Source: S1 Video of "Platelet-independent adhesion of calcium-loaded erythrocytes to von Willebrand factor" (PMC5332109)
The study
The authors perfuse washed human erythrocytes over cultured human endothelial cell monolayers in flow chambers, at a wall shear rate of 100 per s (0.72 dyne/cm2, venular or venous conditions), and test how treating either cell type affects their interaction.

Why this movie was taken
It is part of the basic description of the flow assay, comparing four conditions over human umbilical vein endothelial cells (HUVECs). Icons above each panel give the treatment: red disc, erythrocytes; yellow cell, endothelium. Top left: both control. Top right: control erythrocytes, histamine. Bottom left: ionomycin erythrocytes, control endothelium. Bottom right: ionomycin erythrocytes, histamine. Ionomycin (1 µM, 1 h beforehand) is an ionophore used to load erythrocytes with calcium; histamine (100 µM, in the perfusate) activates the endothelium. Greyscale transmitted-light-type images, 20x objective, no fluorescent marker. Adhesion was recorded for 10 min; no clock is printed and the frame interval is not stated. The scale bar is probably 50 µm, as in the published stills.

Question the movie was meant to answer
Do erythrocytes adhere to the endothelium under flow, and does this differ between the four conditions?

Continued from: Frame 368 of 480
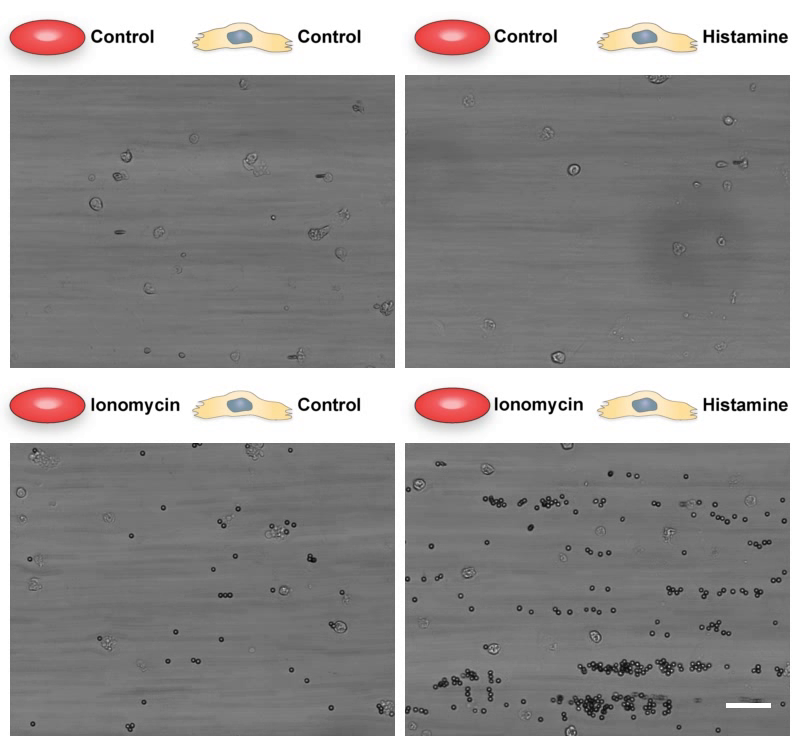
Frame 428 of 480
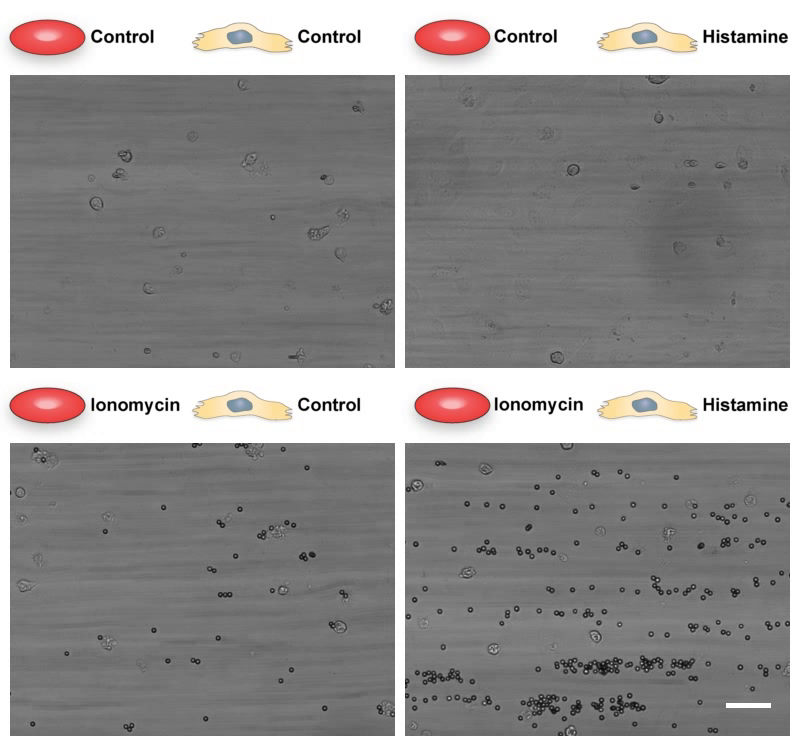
Histamine-treated endothelium is now carrying bound ionomycin erythrocytes out of view in bulk while gaining others, so the total changes little, from roughly 240 to 250. The cluster on the upper track bunches together, slides over 100 µm downstream and creeps across the edge of the field, apparently still attached. Single cells farther up that line then move downstream in lockstep: three spread over about 45 µm keep their spacing almost constant while shifting about 30 µm, and the next row of cells stays still. A shared, slipping strand explains this better than separate bonds breaking and re-forming. Several of these cells also go pale together at times, as if the strand lifted from the monolayer. Von Willebrand factor is the likely strand, but it is not labelled here.

The track below gains a row nearly 100 µm long. The two largest clusters creep about 25 and 55 µm, so resistance to drag varies between sites.

Ionomycin cells on resting endothelium rise slightly, from about 40 to 46. One control erythrocyte leaves resting endothelium, while a few more hold on histamine-treated cells, still sparsely. That panel refocuses and cell positions jump partway through, so some of those arrivals were not seen. A rounded body there moves about 80 µm in total, part of it across the jump, so not all the bodies are fixed.

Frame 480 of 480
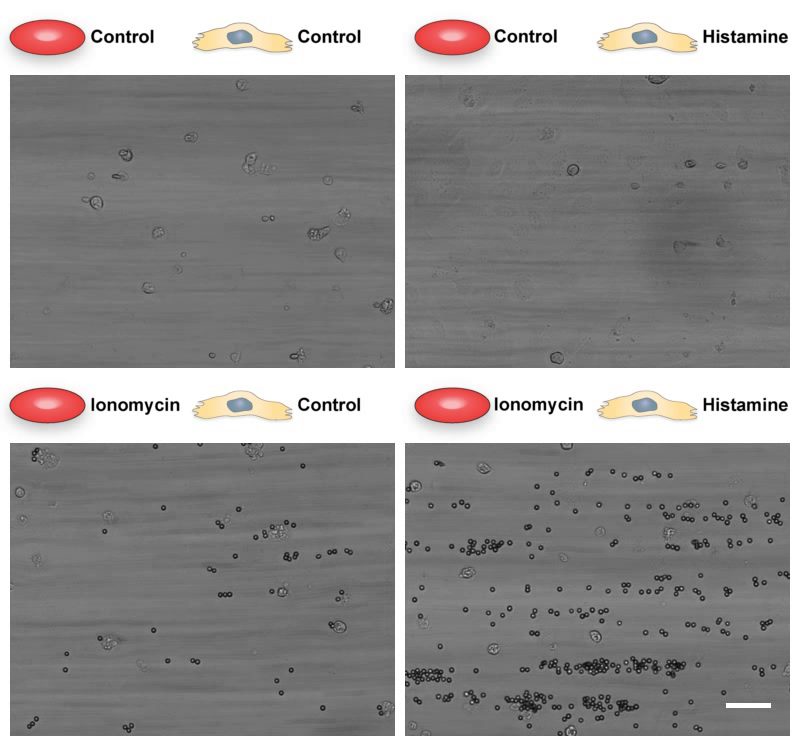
Histamine-activated endothelium ends holding about 300 ionomycin erythrocytes, and its adhesive tracks still fill, slip and reorganise. An upper track gains about a dozen cells around midway. Below it, a spaced row draws together into a compact cluster, probably as upstream cells slip faster than those ahead. The two largest clusters creep only about 10–20 µm downstream, so their combined bonds are resisting drag for now.

Ionomycin cells on resting endothelium reach just over 50 and also form a line there: a small clump slides about 20 µm, then roughly five cells hold upstream of it. Low basal von Willebrand factor release could supply such a site, so lines are not exclusive to activated cells.

Control erythrocytes end at fewer than ten on either endothelium, mostly beside bodies on resting cells, where some come and go while others hold throughout. On histamine-treated cells the rounded body that had been sliding leaves, and another dark rounded cell, larger than an erythrocyte, slides about 30 µm, holds briefly and vanishes; probably these are loose endothelial cells.

Thus calcium loading permits lasting adhesion and histamine greatly amplifies it, whereas histamine alone does little. Aggregates inflate the counts, and von Willebrand factor remains a plausible ligand that this unlabelled movie cannot show.

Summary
Adhesion here requires bonds between erythrocyte and endothelium to form quickly and outlast venular drag. Perfused cells probably reach all four monolayers by frame 30, and the first stop by frame 43 (about 1 min if the frames span the 10 min evenly). Ionomycin erythrocytes, small and round as calcium-driven water loss would make them, then accumulate on histamine-treated endothelium: about 20 by frame 75, 37 by 128, 70 by 188, 90 by 248, 240 by 368 and 300 at the end. Much of the late gain is two ready-made groups that sweep in from upstream (around frames 282 and 334). On resting endothelium they reach about 20 by frame 128, 40 by 308 and just over 50 at the end. Control erythrocytes stay below about ten on either endothelium; many are brief, though a few on resting cells hold for over 130 frames. Attachment is dynamic: cells leave, creep or slide in clusters. Calcium loading probably makes erythrocytes adhesive, while histamine probably adds endothelial ligand, plausibly secreted von Willebrand factor; neither molecule is visible here. In other work, stressed erythrocytes exposing phosphatidylserine bound von Willebrand factor strings on activated endothelial cells, whereas healthy ones did not [PMC6053440].

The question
Yes: erythrocytes adhere under flow, and adhesion differs strongly between conditions. The movie answers this clearly for these four fields. Frame 34 shows no capture in any condition. By frame 128, ionomycin cells adhere to both endothelia while control cells are sparse on resting endothelium and absent on histamine-treated cells. Frames 188 to 480 show histamine amplifying ionomycin-cell adhesion, to about sixfold at the end, while histamine alone has little effect. The size of the amplification is less certain: there is one field per condition, arrival was staggered, and aggregates inflate late counts. The control-erythrocyte plus histamine panel also jumps in focus and cell position near frame 387. The ligand, phosphatidylserine exposure and statistical significance remain unanswered.

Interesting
1. Ionomycin erythrocytes fill long, flow-aligned tracks on histamine-treated endothelium (frames 188–480), with a short line on resting cells. Around frames 384–404, spaced cells on one track slip downstream in lockstep while a neighbouring row stays still, which points to a shared strand. The alignment and lockstep are measured; von Willebrand factor is the probable strand, and the study's labelled movie shows flow-aligned von Willebrand factor strings with erythrocytes stopping on or beside them. Labelling both during this assay, ADAMTS13 treatment or endothelial knockdown would test this.

2. Dense groups enter already assembled (around frames 282 and 334), slide tens of micrometres and re-arrest; one creeps out of the field before frame 428. Aggregates could form by phosphatidylserine-linked sticking or by cells sharing a strand that partly detaches. The movement is clear, the cause open. Annexin V blockade, lower cell density and upstream imaging with labelled strands would separate these.

3. Control erythrocytes, some apparently stretched, hold mostly just downstream of rounded bodies, sometimes across a visible gap, and one apparently creeps about 25 µm away while attached. Dying endothelial cells could expose local ligand, though flow shelter remains possible. I am moderately confident of the position and unsure of the mechanism. Inert beads, flow reversal and death or von Willebrand factor labels would help.

